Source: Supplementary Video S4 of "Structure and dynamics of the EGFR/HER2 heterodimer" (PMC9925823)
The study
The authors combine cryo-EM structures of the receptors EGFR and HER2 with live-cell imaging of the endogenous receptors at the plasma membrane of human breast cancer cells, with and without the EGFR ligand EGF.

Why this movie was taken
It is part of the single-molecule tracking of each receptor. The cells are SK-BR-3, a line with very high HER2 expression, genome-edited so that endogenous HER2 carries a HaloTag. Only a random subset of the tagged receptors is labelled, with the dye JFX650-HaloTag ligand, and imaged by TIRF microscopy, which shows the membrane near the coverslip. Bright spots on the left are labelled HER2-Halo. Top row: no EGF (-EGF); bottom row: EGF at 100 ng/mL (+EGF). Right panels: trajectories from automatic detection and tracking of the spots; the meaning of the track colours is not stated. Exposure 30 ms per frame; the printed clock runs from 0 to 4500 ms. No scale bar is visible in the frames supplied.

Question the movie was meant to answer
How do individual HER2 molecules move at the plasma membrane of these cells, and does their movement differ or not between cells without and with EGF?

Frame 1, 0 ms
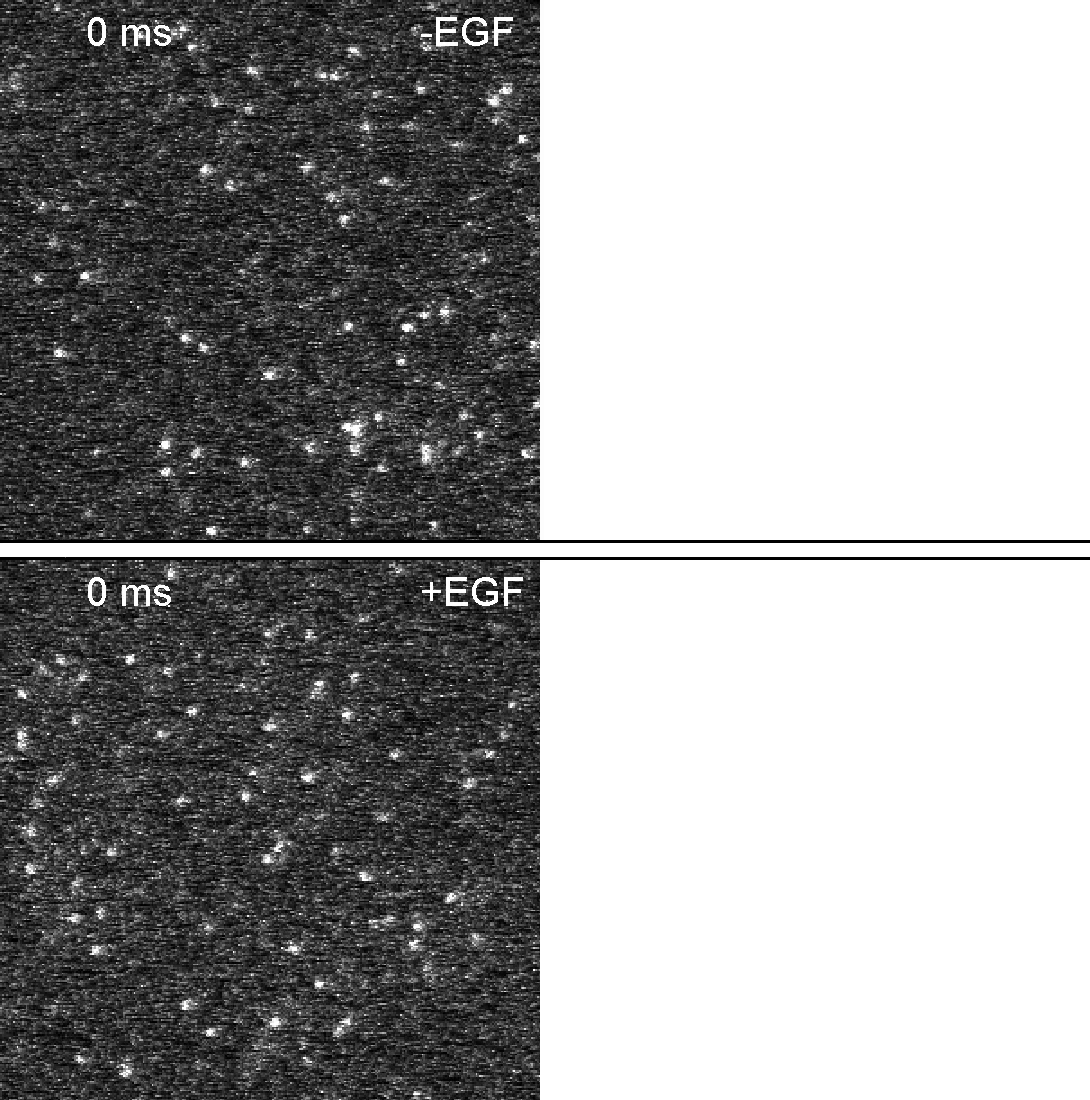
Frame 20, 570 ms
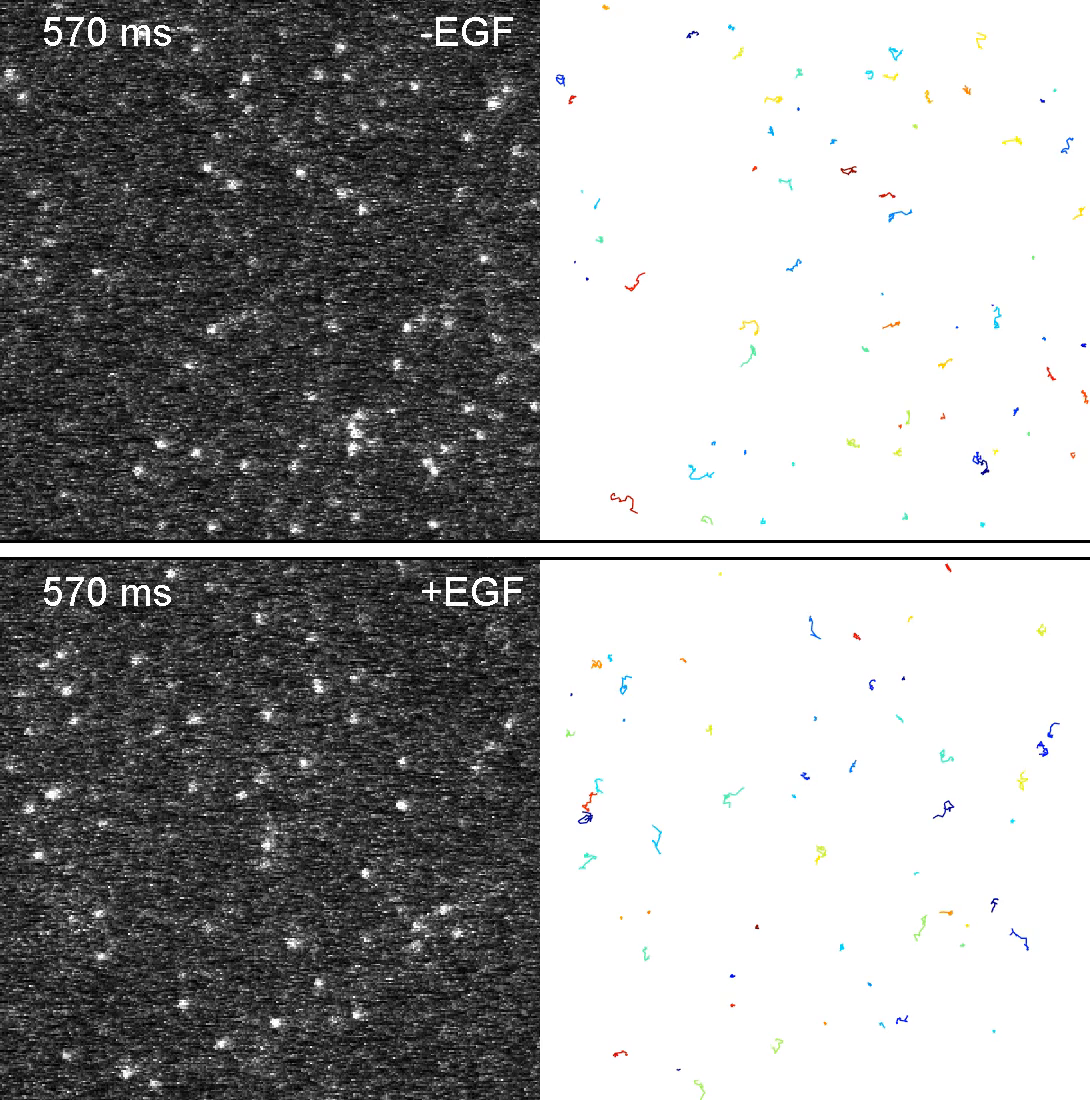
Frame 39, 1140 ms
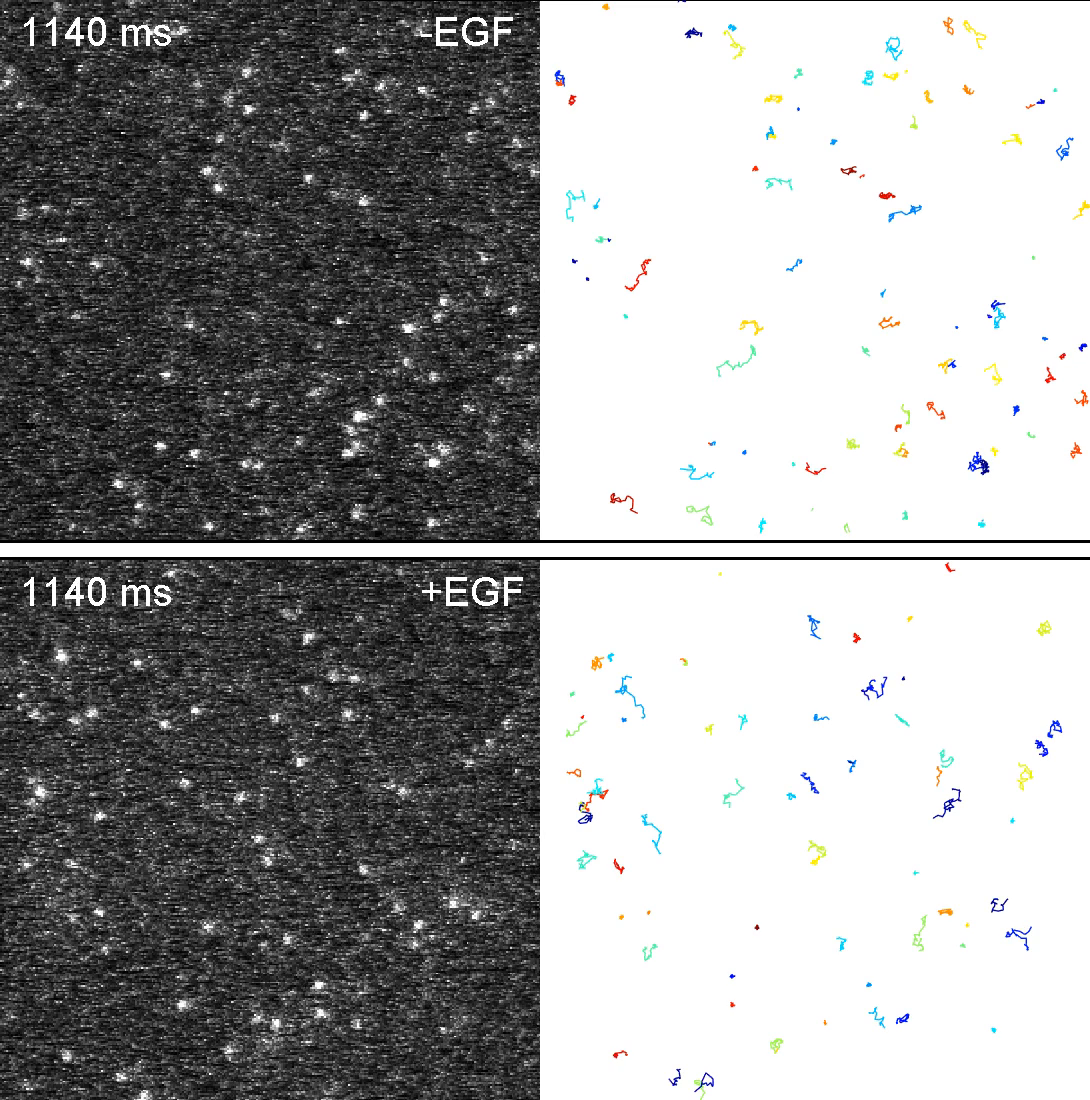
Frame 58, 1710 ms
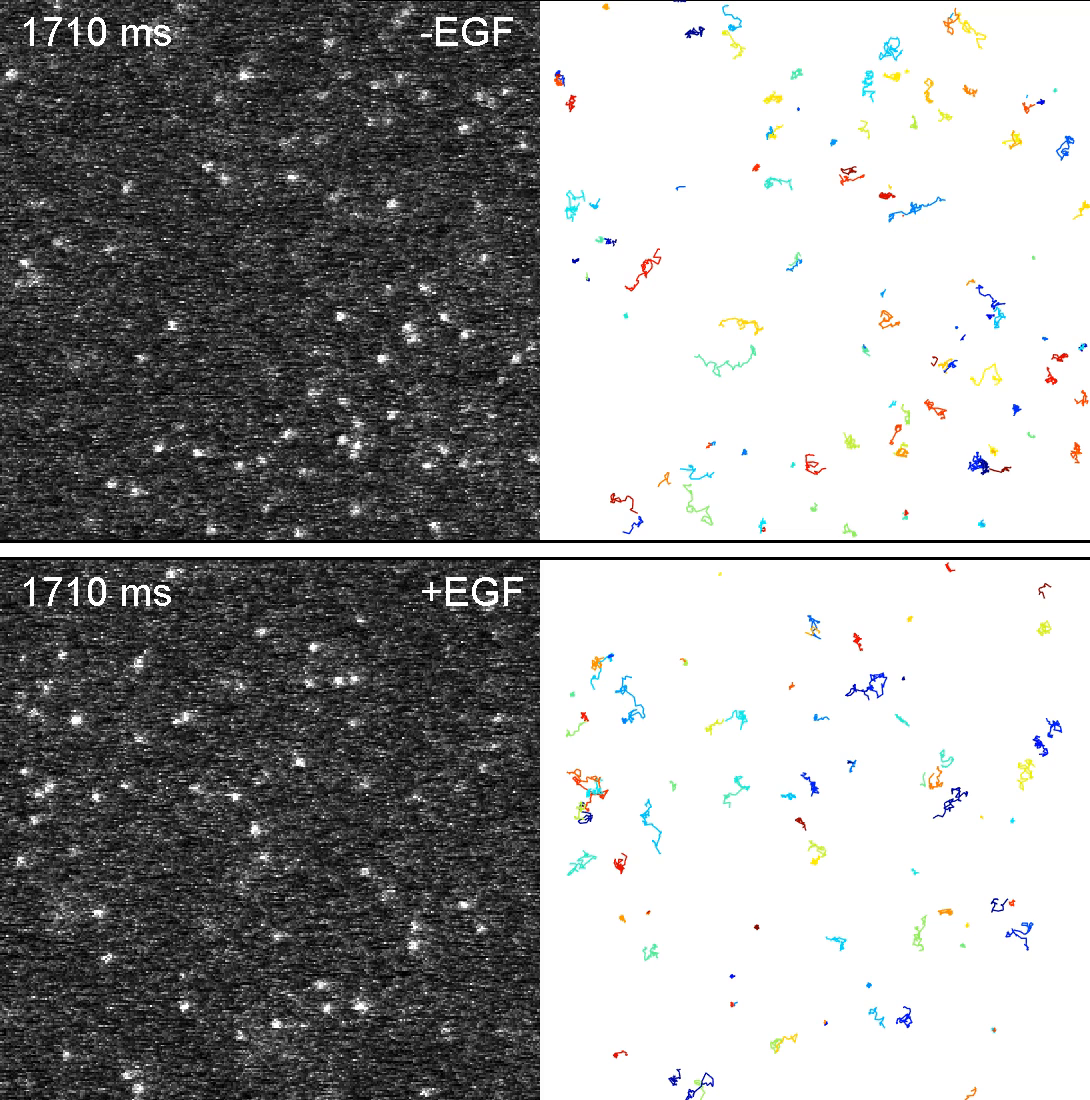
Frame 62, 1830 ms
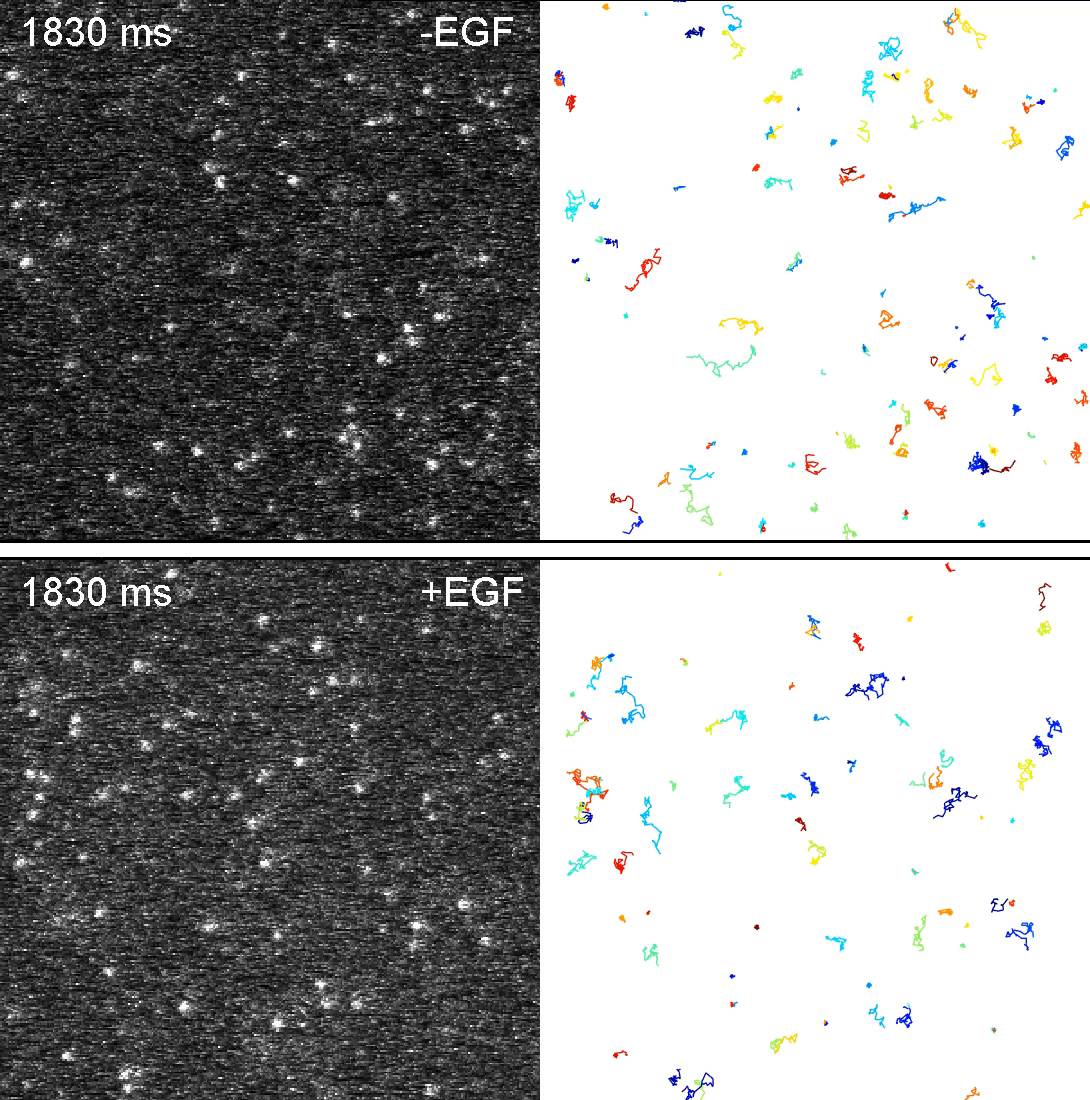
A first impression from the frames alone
A HER2 hotspot loosens and refills at the same place for the whole 4.5 s, without ligand. Seen: a bright group is present at 0 ms, scatters into dimmer separate spots near 1710 ms, tightens again by about 1980 ms, and keeps tightening and loosening in the same neighbourhood to 4500 ms. Its shape and brightness change from sheet to sheet, so it is not one rigid aggregate. Known: in HER2-overexpressing cells HER2 is enriched on ruffles and protrusions, and cortical actin can confine receptors. Inference: the place, more than any particular set of molecules, may be what persists, such as a fold, an actin-bounded domain or an assembly that exchanges members. Notes 3 and 5 lean towards chance neighbours, but repeated regrouping at one address makes pure chance less likely. It needs no EGF, so it could be a site where HER2 homo-interactions are favoured by local density.

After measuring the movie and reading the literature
Bright HER2 group: a few slow neighbours
In one untreated cell the brightest group of HER2 spots stays in place for 4.5 s, but it looks like a handful of individually visible, lingering molecules that rearrange while their total dims, and no molecule was tracked arriving from outside.

Two tests the claim needs cannot be run: there is no membrane, actin or clathrin channel with this movie, and identities are lost when spots touch. So the cause of the crowding is untested, and this is one site in one cell.

The group itself is real. In the untreated SK-BR-3 cell it is the brightest micrometre-sized disc of all eight panels in the paper's four movies. Its outline also behaves roughly as the first reader said: the spread falls from about 19-22 pixels around frames 46-60 to about 13 soon after, then grows again.

The refilling is what the pixels do not show. Measured in isolated-spot units, the patch holds 7.8 when loose (frames 51-60) and 8.3 when regrouped (61-70), then drops to 6.2. The upper half loses most of its light for good. Five tracks each spend at least 60 frames inside, the most of 16 bright discs examined; no track was seen to enter from outside and one left, while the same measure does find entries at other discs. Close-ups show four to six separate spots, and the authors' own track panel draws several trajectories there. The simplest reading is lingering neighbours that rearrange and slowly thin out.

Some measurements cut the other way. Seven tracks start and six end inside the site; these may be linking breaks or bleaching, but could hide exchange. The lower half dims and then brightens, and identities may swap near frames 73-83.

Whether the crowding exceeds chance is unsettled. Counting spots, it does not: shuffled tracks match the peak in about a quarter of trials. That test reliably catches five extra residents but not three or four, and touching spots are undercounted. By brightness the answer runs from 0 of 500 to 64%, depending on how untracked light is modelled, before allowing for eight panels. Two EGFR panels also exceed their brightness null at p=0.03, and site molecules are no slower than others (p=0.81). Neither supports a HER2-specific trap. Homo-interaction is untested; visible spots are too far apart to be dimers.

The paper pools tracks and shows about half of SK-BR-3 HER2 confined or immobile, little affected by EGF (Fig. 5c). Figs 5, 6, S7 and S8 contain no hotspot. The nearest published result is ErbB2 homodimers on actin-rich ruffles in fixed SKBR3 cells (PMC7344305); a ruffle or fold remains a possible cause here. Persistence and rearrangement are seen; loosen-and-refill is not supported; interest is low.

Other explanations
1) Membrane fold, ruffle or closer basal contact that enriches any membrane protein: about 0.17. For: excess brightness, elongated shape, EGFR panels with p=0.03; ErbB2 is enriched at actin-rich ruffles (PMC7344305). Against: nothing measured; needs a membrane dye or actin channel, which does not exist here. 2) HER2 domain at a fixed address that exchanges members (reader's claim): about 0.1. For: starts and ends inside, lower half brightening, ambiguous swaps. Against: 0 tracked entries, total light falls, no slowing, similar discs in EGFR panels. 3) HER2 homo-interaction: untested; visible spots lie roughly 0.4-1 µm apart, too far for dimers, and overlapping pairs are unresolved; included in rival 2. 4) Clathrin pit or endosome: under 0.05; patch is larger than a pit, and in the paper HER2-mEGFP looks even rather than clathrin-enriched (Fig. 6b, S8c,d). 5) Display, drift or codec artefact: under 0.05; frames are not repeated (smallest inter-frame difference 32).

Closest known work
Nearest: PMC7344305 (passages opened): fixed SKBR3, ErbB2 homodimers associated with actin-rich ruffles and absent from actin-low regions. Same receptor and line; theirs has actin and nanometre distances but no time. Left as new here: only that one crowded patch lasts 4.5 s in a live cell. PMC4981600 (passages opened): simulated ErbB2/ErbB3 confinement domains, parameterised from tracking in CHO cells. PMC4648588 (passages opened): EGFR switches between free, confined and immobile and aggregates in clathrin pits without needing ligand. PMC10170156 (passages opened): unliganded EGFR confined in tetraspanin nanodomains, cells with little HER2. PMC9179327 (passages opened): HER2 clustering in SK-BR-3 by localisation microscopy, no dynamics. Seen in search only: PMC7018998, PMC7279600.

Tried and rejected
First detection run gave no output, redone. Poisson tail not used as the verdict: it ignores track persistence and choice of the brightest site. Count nulls found no excess; the planted control shows they would catch 5 unmerged extra residents but often miss 3-4, and merging lowers the observed count. Brightness null with scaled tracks (p=0.64) is too lenient, with uniform residual (0/500) too strict; the middle one gives 0.014 before allowing for 8 panels. Slower mobility at the site: tested, not found. A planted-exchange control was not run; the entry count was instead checked on 15 other bright discs, where it does find entries.

